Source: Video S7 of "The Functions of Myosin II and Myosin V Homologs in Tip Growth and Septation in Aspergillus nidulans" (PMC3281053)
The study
The authors delete or fluorescently tag two myosin genes of the filamentous fungus Aspergillus nidulans, myoB (myosin II) and myoE (myosin V), and image living hyphae to learn what each does in tip growth and septum formation.

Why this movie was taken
It shows a living hypha of a strain in which myoE has been deleted; Video S6 is the companion movie of a strain with myoE intact. The hypha expresses GFP-SynA, shown here in greyscale. SynA is a synaptobrevin homolog (a v-SNARE) used as a marker for exocytic vesicles and endosomes. Vesicles carrying material for growth travel to the hyphal tip, where an organelle called the Spitzenkörper is thought to act as a vesicle supply centre. One panel, one focal plane, an image every 0.112 s; 178 frames, so about 20 s in all. Playback is slowed almost 9 times. No clock or scale bar is visible in the frames supplied, and the scale is not given.

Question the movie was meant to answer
Without MyoE, where in the hypha is GFP-SynA found, and do the GFP-SynA particles move, and how?

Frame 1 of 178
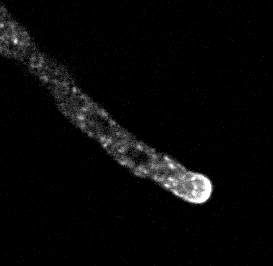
A hypha grows by fusing secretory vesicles with the plasma membrane at its tip, and SynA is a v-SNARE that helps drive that fusion. In A. nidulans, other work suggests that kinesins carry vesicles along microtubules over long distances, while myosin V moves or holds them on actin near the apex, where they gather in the Spitzenkörper. After fusion, SynA enters the plasma membrane and is retrieved by endocytosis just behind the tip, so it marks both outgoing vesicles and recycling endosomes. This hypha lacks MyoE, the myosin V, so the movie tests what delivery and movement remain.

The cell is still polarised: GFP-SynA is most concentrated at the apex, lining the dome as a bright cap that extends further back along one flank. This implies that exocytosis still reaches the tip, or did recently. Inside the dome, SynA forms several patches set back from the membrane rather than one compact apical spot, so no obvious Spitzenkörper-like cluster stands out, although the bright cap could mask one. Behind the tip, puncta, probably vesicles, endosomes or Golgi elements, lie throughout the cytoplasm, many near the cortex, around dark regions that are probably nuclei or vacuoles excluding SynA. One frame cannot show whether they move.

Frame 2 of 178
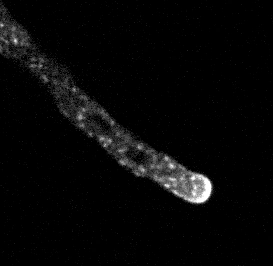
Over this tenth of a second, most of the GFP-SynA compartments stay where they were. The brighter puncta behind the apex, those bordering the dark regions and the patches inside the dome can all be matched between the two frames, with little or no displacement. A motor-driven organelle moving at a few micrometres per second, as reported for fungal microtubule transport, would cover only a few tenths of a micrometre in this time. The match therefore argues against a large, fast shift of the bright population, but cannot show that these compartments are anchored.

Some fainter puncta change in brightness or outline, including a cluster well back in the hypha that now looks more like separate spots. Small vesicles moving through the focal plane could do this, but so could noise between exposures. The apical cap is unchanged, as expected for SynA held in the plasma membrane, where exocytosis and retrieval would barely alter the total this quickly.

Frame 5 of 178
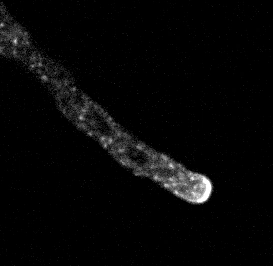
Two behaviours now separate among the SynA compartments. Some hold their place for a third of a second: the trio of puncta at the cortex between the two dark regions, and the pair just behind the dome, keep their arrangement. A vesicle running steadily at 2 to 3 µm/s would have covered most of a micrometre, so these compartments are not in sustained fast transport. They may be Golgi elements or endosomes that are tethered, or simply waiting for a motor.

Others are less stable. A bright punctum at the cortex beside the dark region nearest the tip fades progressively, leaving only faint signal. It may have left the focal plane or split up; faint signal also shifts rearward from near its site, so departure away from the tip is possible, but this interval is too short to establish a run. Inside the dome, a punctum against the flank on the pair's side keeps its site, while fainter patches around it change too quickly to follow, consistent with mobile vesicles, though noise contributes. They still form no lasting compact cluster, while the apical membrane stays strongly labelled without MyoE.

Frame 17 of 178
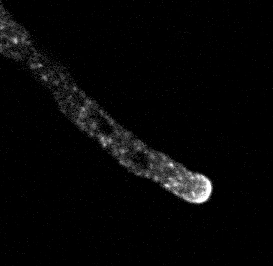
Without MyoE, small SynA carriers still run along the hypha while the larger compartments wait. Followed frame by frame over 1.3 s, a faint punctum travels away from the tip along the cortex of the rear dark region, on the pair's flank, and fainter ones run rearward on the opposite flank and beside the rear dark region. Another moves tipward between the dark regions. They keep a steady course at nearly one hyphal width per second, roughly 2 to 3 µm/s if this hypha is about 3 µm wide, as expected for microtubule motors: probably kinesin toward the tip and dynein away from it. These carriers could be secretory vesicles or endosomes.

The brighter compartments behave differently. The cortical cluster between the dark regions persists while its members brighten and shift relative to one another, and of the pair behind the dome one punctum stays bright while its partner dims late. These look like tethered or paused Golgi elements or endosomes. Inside the dome, one flank punctum keeps its site among less stable patches. The apical membrane stays enriched, with no lasting compact cluster behind it.

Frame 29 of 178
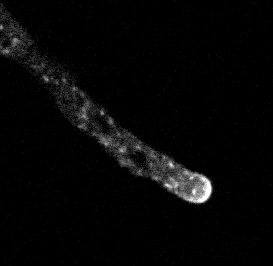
SynA carriers keep running in this 1.3 s without MyoE, mostly away from the tip. One passes rearward beside the rear dark region, covering about three-quarters of a hyphal width in a second, and another passes the front dark region on the flank opposite the pair. At the end, a carrier starts rearward from the flank of the dome. Dynein could drive these runs; recycling endosomes and secretory vesicles that were not retained at the tip are both possible cargoes.

Along the pair's side of the rear dark region, diffuse signal resolves into two puncta. The rear one brightens in place, as if gathering SynA or settling into focus. The forward one moves tipward by about a third of a hyphal width in the last half-second, so neighbouring compartments can differ in motor activity.

The larger compartments linger: the bright punctum behind the dome stays put, and the cortical cluster between the dark regions keeps its site. Inside the dome, a small off-axis compartment near a flank can be followed and ends brighter; it could be an endosome or a vesicle cluster, but is not clear evidence of a Spitzenkörper. The apical membrane stays enriched, and tip advance is not detectable.

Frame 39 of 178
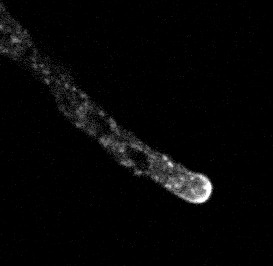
A SynA carrier now runs from the flank of the dome back past the cortical pair, showing that fast transport away from the tip persists without MyoE. It covers about one hyphal width in 1.1 s. As it crosses the forward member of the pair the two appear joined, and it then stands out as a second punctum near the rear member's site. The apparent growth of the pair is therefore mainly a carrier passing through, not fusion or splitting. Its speed suits dynein on a microtubule, and its cargo could be a recycling endosome or a vesicle returning from the tip.

Inside the dome, the small flank compartment stays bright for roughly the first half-second, then dims and loses its compact form. It may be an endosome or vesicle cluster changing shape or leaving the focal plane, and is unlike a stable Spitzenkörper.

Of the two cortical puncta beside the rear dark region, the forward one finishes its short tipward move and slows, while the rear one fades in place late on. The apical membrane remains enriched in SynA.

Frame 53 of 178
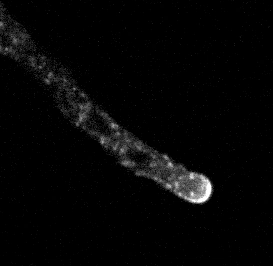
SynA carriers move in both directions along one flank of the hypha in this 1.6 s without MyoE. The carrier that crossed the cortical pair continues rearward past the front dark region, and the rear member of the pair dims as it leaves. Meanwhile another carrier starts behind the rear dark region and runs tipward along the same flank, so that by the end the two are approaching each other between the dark regions. Each covers about one and a half hyphal widths. Opposite runs on nearly the same path suggest shared or neighbouring microtubules used by kinesin and dynein, although no microtubule is labelled here.

Inside the dome, one punctum against the flank, on the same side as the pair, stays at its site and brightens, mostly in the last half-second. It lies near where endocytic retrieval is concentrated in other A. nidulans work, so it could be an endosome gathering SynA, but a vesicle cluster or drift into focus would look similar. The small compartment on the opposite flank becomes compact again near its earlier site. The space between them is fairly even, without an axial cluster resembling a Spitzenkörper, and the apical cap holds.

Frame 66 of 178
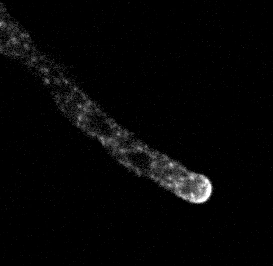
Long-range SynA transport toward the tip continues without MyoE. The tipward carrier on the pair's flank passes from between the dark regions to beside the front one during this 1.5 s, still at a steady speed. On the opposite flank, a second carrier runs tipward by more than half a hyphal width in under a second and brightens as it nears the region behind the dome. Others run rearward between the dark regions and beside the rear one, faster than most. Transport in both directions therefore does not need myosin V, as expected if kinesins and dynein carry these vesicles or endosomes.

At the cortex beside the front dark region, opposite the pair's flank, an elongated compartment briefly looks curved or ring-like, then narrows and fades into a thin rim. It may be an endosome or Golgi element changing shape, or tilting out of focus. The tipward carrier on that flank was already ahead of it before it narrowed, so it is not clearly a fragment.

The forward member of the pair stays bright while the rear one dims. The flank punctum in the dome holds its site for about 1.2 s before weakening, and the apical cap persists.

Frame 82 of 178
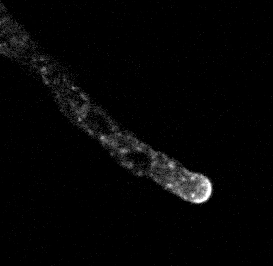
A SynA carrier completes a long run toward the tip without MyoE. Having started behind the rear dark region, it reaches the cortical pair behind the dome about 1.2 s into this interval, after some three and a half hyphal widths in 4 s. The rear member of the pair brightens about when it arrives and then dims, so the change there is at least partly cargo arriving rather than jiggling alone. Another carrier follows along the same flank, passing the front dark region. Kinesin on microtubules probably drives both, and they may be supplying the tip.

Other SynA compartments stay at fixed cortical sites. Beside the front dark region on the opposite flank, the thin rim left by the fading compartment resolves into two puncta that hold their places, so it may have been several organelles overlapping, although fission would also fit. Between the two dark regions, one punctum becomes compact and brightest about 1.2 s in, perhaps an endosome or Golgi element tilting into focus.

Inside the dome, bright spots on opposite flanks border a fairly even interior and do not form a single axial Spitzenkörper-like body. The apical cap is maintained.

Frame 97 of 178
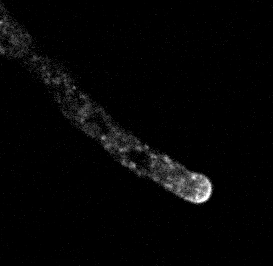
Tipward SynA carriers dominate the traceable runs in this 1.7 s without MyoE. One comes up the flank past the front dark region, slows and reaches the cortical pair behind the dome. As it arrives in the last half-second the rear member brightens, and the pair becomes a short band along the cortex. The band therefore probably combines delivered cargo with resident organelles; whether they fuse is not shown. Slowing here might mean that a kinesin has reached the end of its track, or that the carrier is caught among waiting compartments.

Inside the dome, the punctum on the pair's flank keeps its place and ends compact and bright. The compartment near the opposite flank creeps toward the apex by about a fifth of a hyphal width and begins to blend with the apical cap. It moves many times more slowly than the cortical carriers, so it could be dragged or drifting, or moved by another actin-based process, and it is not a motor run of the same kind. Neither forms an axial Spitzenkörper-like store.

The punctum between the dark regions and the two beside the front one hold their sites, and the apical cap persists.

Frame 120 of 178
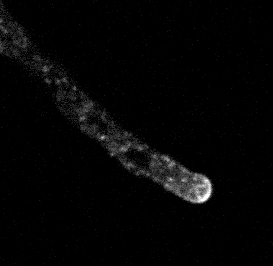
The cortical pair behind the dome acts as a crossing point for SynA carriers in this 2.6 s without MyoE. The tipward carrier that had reached it merges with the forward member early on. In the last second another carrier starts between the pair and the dome and runs rearward through the pair, which first shows three puncta in line, then a bright streak, then separate puncta again. The streak is therefore largely cargo passing away from the tip. A further carrier starts rearward beside the rear dark region. Bidirectional traffic so close to the tip suggests that carriers are not being held there, as reported for Rab11 secretory vesicles when myosin V is missing [PMC9802684].

Inside the dome, the compartment that was creeping apically merges with the cap within about a second. It may have joined the apical membrane or simply come to lie against it. The opposite flank punctum persists for nearly 2 s, then weakens.

The two puncta beside the front dark region fade in place, and the punctum between the dark regions stays bright. Two compact puncta stand out in the cytoplasm behind the dome at the end, at sites that already held weaker signal. The apical cap holds, still with no single Spitzenkörper-like body behind it.

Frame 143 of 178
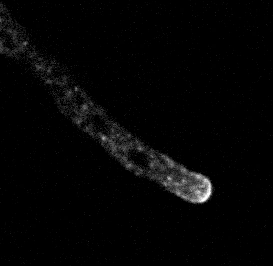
SynA carriers leave the cortical pair in both senses of traffic during this 2.6 s without MyoE: several run away from the tip, and at least one comes toward it. The rearward carrier from the previous second clears the pair, and late in the interval another departs from its rear member and moves past the front dark region, just as the pair looks like a streak. A tipward carrier passes the front dark region on the same flank over about 1.5 s, and one beside the rear dark region runs rearward. Kinesin and dynein probably share this cortical route.

The larger compartments stay at their sites. The two compact puncta in the cytoplasm behind the dome stay recognisable for about 1.7 s, blur, then re-form in nearly the same places, the rear one brighter. Beside the front dark region, a cortical punctum that had faded regains its outline, which favours drift through the focal plane over permanent loss.

Inside the dome, the punctum on the pair's flank creeps toward the apex by about a sixth of a hyphal width, while other patches give way to finer, more even signal, perhaps dispersed vesicles, though bleaching lowers contrast. The apical cap persists without a visible Spitzenkörper-like store.

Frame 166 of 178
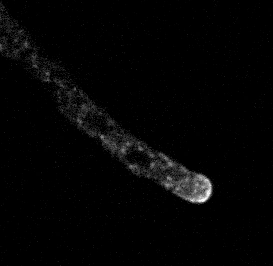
SynA carriers run mainly away from the tip in this 2.6 s without MyoE. One that left the cortical pair continues past the front dark region. Another starts near the rear of the dome and passes rearward through the pair, which alternates between a streak and separate puncta as it goes by. On the opposite flank a carrier departs from beside the punctum between the dark regions and runs along the rear dark region for about one hyphal width in 1.3 s. At least one carrier moves tipward past the front dark region. The steady rearward traffic from the tip suits dynein carrying recycling endosomes, or secretory vesicles that were not captured at the apex.

Resident compartments outlast their own fading. The two compact puncta in the cytoplasm behind the dome keep nearly the same spacing, the forward one losing definition only at the end. A punctum on the tip-facing edge of the front dark region sharpens and holds its place, and the cluster at its rear edge becomes distinct again. Crowding around a nucleus or vacuole may help confine them.

Inside the dome, fine patches are too brief to track. The apical cap persists, with no lasting Spitzenkörper-like cluster visible.

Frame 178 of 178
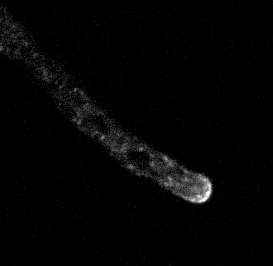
Some SynA carriers are still moving in the last 1.3 s without MyoE: behind the rear dark region, one runs tipward by about two-thirds of a hyphal width in under a second. Signal is now weaker through bleaching, so faint carriers are harder to follow.

The larger compartments hold their sites. In the cortical pair, the rear member becomes the brighter one by mid-interval, then the two blend into a streak. The punctum between the dark regions and the one on the front dark region's tip-facing edge also stay put. The forward of the two cytoplasmic puncta behind the dome regains a compact outline at its old site for about half a second, then fades, so it is probably the same organelle returning to focus.

Over the whole 20 s, SynA stays enriched at the apical membrane without a lasting Spitzenkörper-like cluster, while carriers run both toward the tip and away from it. Microtubule motors can therefore probably sustain delivery and recycling without MyoE, whereas gathering of vesicles behind the apex seems weak. That fits a myosin V that captures or concentrates vesicles on actin at the tip rather than being needed for the long haul.

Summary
A hypha grows when vesicles carrying v-SNAREs such as SynA fuse at the apex. Endocytosis then retrieves SynA just behind the tip. Without MyoE, this cell kept its polarity for about 20 s: SynA lined the apical dome throughout, although signal in the hypha fell by about 40%, probably mainly through bleaching. No tip advance was detectable.

Two populations lie behind the dome. Small, faint carriers run along the hypha in both directions, mostly near the cortex, at roughly 0.5 to 1 hyphal width per second. Brighter compartments stay at their sites for seconds, some for almost the whole movie, and may be tethered or paused late Golgi elements or endosomes; in other A. nidulans work SynA colocalises with late Golgi [PMC11578586]. Several changes in the cortical pair behind the dome were carriers arriving or passing through.

Inside the dome, a punctum on each flank persisted for many seconds. One crept toward the apex and merged with the cap at about 11 to 12 s. No lasting axial cluster appeared.

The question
The movie answers both parts. Without MyoE, SynA occupies the apical membrane, scattered patches inside the dome, and puncta along the hypha (frames 1, 17, 66, 120 and 178). No lasting Spitzenkörper-like cluster is visible, although the saturated cap could hide one early on. In the myoE-intact companion, Video S6, SynA instead fills the whole apex with a compact bright mass.

The particles do move. One ran tipward for about three and a half hyphal widths in 4 s (frames 40–77), another rearward from the dome for nearly three widths in 3 s (frames 27–54), and others passed the pair rearward at frames 112–128 and 139–157. About 30 runs in each direction could be detected, a similar total to Video S6. If this hypha is about 3 µm wide, speeds are roughly 2 to 3 µm/s, which suits kinesin and dynein; no motor or microtubule is labelled. Long-range movement therefore does not need MyoE, while accumulation at the Spitzenkörper seems to. One hypha of each strain cannot settle that.

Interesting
Carriers run rearward from close to the tip. In other work, Rab11 secretory vesicles are normally tethered at the tip by actin, and their bidirectional movements become visible when myosin V is missing [PMC9802684]. Some of these carriers may be such untethered vesicles, but recycling endosomes are equally possible, and rearward runs also occur in Video S6. Confidence is high in the runs, low in their identity. Rab11 and early endosome markers, with a dynein or kinesin-1 mutant, would separate them.

The SynA cap is lopsided, extending further back along one flank, most clearly at the start. Exocytosis may be broader there or retrieval slower, but hyphal tilt could produce the same pattern. Confidence is high in the asymmetry, low in its cause. Z-stacks, photobleaching recovery and an endocytic actin-patch marker would help.

The dome looks slightly swollen, with a shallow neck behind it on one flank, unchanged over 20 s. Hyphae depleted of myosin V are reported to be about twice as wide and to elongate more slowly [PMC3237463], so poorly focused delivery might widen the tip. Confidence is low from one hypha; measuring tip width and growth rate over minutes in many hyphae of both strains would test it.

